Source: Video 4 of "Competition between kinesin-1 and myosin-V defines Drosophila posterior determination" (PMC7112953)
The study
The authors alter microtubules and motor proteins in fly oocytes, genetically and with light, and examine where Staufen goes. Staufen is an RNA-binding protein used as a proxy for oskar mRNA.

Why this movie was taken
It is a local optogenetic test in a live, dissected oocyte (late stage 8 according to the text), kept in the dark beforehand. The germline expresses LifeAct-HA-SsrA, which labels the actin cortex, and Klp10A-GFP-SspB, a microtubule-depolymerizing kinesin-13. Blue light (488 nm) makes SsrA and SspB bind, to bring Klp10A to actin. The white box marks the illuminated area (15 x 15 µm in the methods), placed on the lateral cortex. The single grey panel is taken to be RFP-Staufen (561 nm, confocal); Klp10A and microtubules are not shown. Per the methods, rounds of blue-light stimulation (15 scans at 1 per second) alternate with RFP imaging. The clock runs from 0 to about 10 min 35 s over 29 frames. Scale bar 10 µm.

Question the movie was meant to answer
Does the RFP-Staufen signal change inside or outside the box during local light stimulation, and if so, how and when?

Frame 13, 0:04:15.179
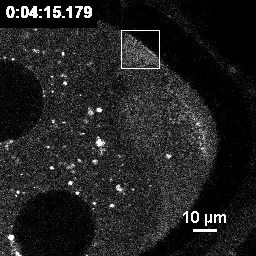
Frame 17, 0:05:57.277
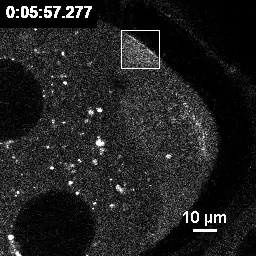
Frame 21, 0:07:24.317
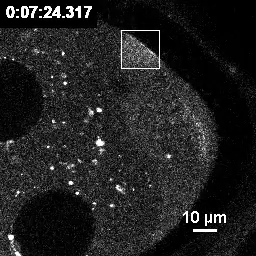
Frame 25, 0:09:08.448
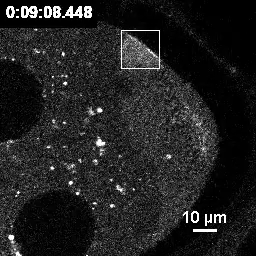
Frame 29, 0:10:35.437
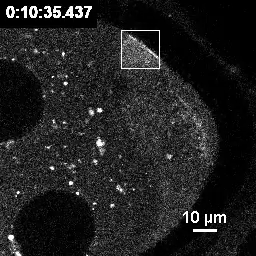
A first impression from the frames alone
A thin Staufen-channel line forms at the lit cortex minutes after the diffuse rise. The boxed cytoplasm brightens from about 1 min. The edge first shows bright grains at about 3:30, is a broken line by 3:52-4:15, and covers nearly the whole lit edge by 5:57, lasting to the end. The unlit cortex beside it gains no comparable line. SsrA/SspB binding takes seconds, so a lag of minutes suggests a slower step, such as progressive loss of cortical microtubules, falling kinesin-1 clearance and capture by actin/myosin-V (inference). This would mean that lateral cortex already able to hold Staufen is normally kept clear by its microtubules. Klp10A-GFP on LifeAct, seen in the red channel, could also give a thin line.

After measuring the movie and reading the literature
Staufen line at lit cortex: real, already published
When blue light recruits a microtubule-destroying protein to a patch of a fly egg cell's edge, Staufen signal starts to rise at that edge at once (4 of 4 stimulations, 2 cells) but stands out as a bright line in only one of the two cells, where it seems late because the edge starts dimmer than the interior; the source paper already plots this line.

Staufen, which travels with oskar RNA, is normally kept off the side cortex of the fly oocyte. Here blue light brings the microtubule destroyer Klp10A to actin in a small square on that cortex. The first reader saw a thin bright line at the lit edge minutes after the square brightened, and read the delay as a slow extra step.

What cannot be tested here comes first: the movies contain no myosin-V or kinesin-1 perturbation, no oskar RNA and no inactive SspB-GFP control, so cause is not shown by this movie.

The line is real but not general. It rises above the interior in 2 of 4 cortical stimulations, both in one oocyte (Videos 4 and 5), with any of three edge masks, while the unlit cortex stays at 0.69-0.77 of its interior. In the other oocyte, Video 6, both cortical boxes fill but the rim ends at most 1.04 times the interior.

The delay is not a late start. Rim signal begins to rise within 0-15 s in 4 of 4 stimulations, and synthetic delays of one to three minutes would have been recovered. The rim starts dim, so in Video 4 it overtakes the interior only near 4 min, when the eye sees a line. Against this, the rim approaches its plateau more slowly than the interior in 2 of 4 (Video 4, Video 6 box 1), about equally in one and faster in one, and a few off-peak bands gave late onsets of excess. A modest slower component is not excluded.

The whole response takes minutes, as does the microtubule loss in Video 2 (one oocyte). 

The source paper already reports the line: Fig. 4C shows it, Fig. 4E (N=4) has a cortical peak at 10 min barely present at 5 min, and Fig. 4D is flat without Klp10A (N=27) and nearly flat after colcemid (N=24), which removes microtubules. Colcemid oocytes still carry Klp10A-GFP, and Video 2 gains no red line, so GFP turning red is unlikely though not closed. A follow-up preprint measures cortical exchange.

Less well explained is that signal fills the square in 5 of 5 boxes, including the one box without cortex (33 to 129), without a depleted ring, and about 60% remains some 20 min after light-off in one box. Trapping in cytoplasm, direct Klp10A binding or photochemistry could each do this. The finding as handed in is ordinary: a published line with an over-read delay.

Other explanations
1) Red signal from Klp10A-GFP-SspB made by blue light (GFP redding), about 10%. For: it would label actin and fill the square; blue-light conversion of mCD8-GFP and GCaMP is reported in fly brain (PMC4575167); the no-Klp10A control also lacks GFP. Against: colcemid oocytes keep the GFP fusion yet rise only ~1.1x (N=24; assumes equal expression); Video 2 has the same fusion and light, and the box loses red signal (1 of 1; gain unknown). PMC4493561 found no red form of purified EGFP with 488 nm alone. 
2) Photo-brightening of RFP alone, about 2%: no-Klp10A control flat (N=27). 
3) Direct Klp10A-Staufen association on actin, about 15%: would explain box 3 and weak edges in Video 6. Against: colcemid result, though colcemid may also change the starting Staufen distribution (inference). 
4) Drift, focus, saturation or display, about 2%: checks. A small change of edge shape is possible; three edge masks give the same line in Videos 4 and 5. 
5) Delayed cortex-only step, about 8%: rim onset 0-15 s in 4 of 4, and lags of 60 s or more would be recovered. For it: rim slower to plateau in 2 of 4 (Video 4 and Video 6 box 1), and a few off-peak bands with late excess.

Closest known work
PMC7112953 (opened; source paper): nearest; same line, same interpretation, with controls. Left over here: rim onset measured against interior onset (4 stimulations, no lag of a minute or more), which narrows the reader's claim rather than adding biology. 
PMC13692671 (opened in passages; follow-up preprint): restates that Staufen rapidly accumulates where cortical microtubules are 'shaved' and estimates binding about 2.6/min and unbinding about 1.15, 0.80, 0.24/min at anterior, mid-lateral and posterior cortex. Same idea; differs in method, with no optogenetic time course in the passages read. 
Krauss et al. 2009 (not opened; as cited in the source paper): osk mRNA uniformly cortical in Khc clones, diffuse in MyoV Khc double clones. 
PMC2585615 and PMC5643094 (not opened, abstracts only): oskar transport and delivery. 
PMC4575167 and PMC4493561 (opened in passages): GFP/GCaMP photoconversion, for the artefact rival.

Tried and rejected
The full-time mean edge map is biased outward by the late line, so the analysis was repeated with early and late masks and several depth bands: the line in Videos 4 and 5 and the early onset hold for the main band; Video 6 never exceeds 1.04. The first rim band lay partly outside the cell and was replaced. First Video 2 edge mask was wrong and was replaced by fixed windows. Box 1 left-edge blur fits failed and were not used. Delayed onset, drift, saturation and repeated frames were tested and rejected. The baseline includes images at 17-20 s, taken just after the first light round, so onset is known only to about 20-40 s. Videos 5 and 6 hold repeated frames, removed; their times were taken as evenly spaced.

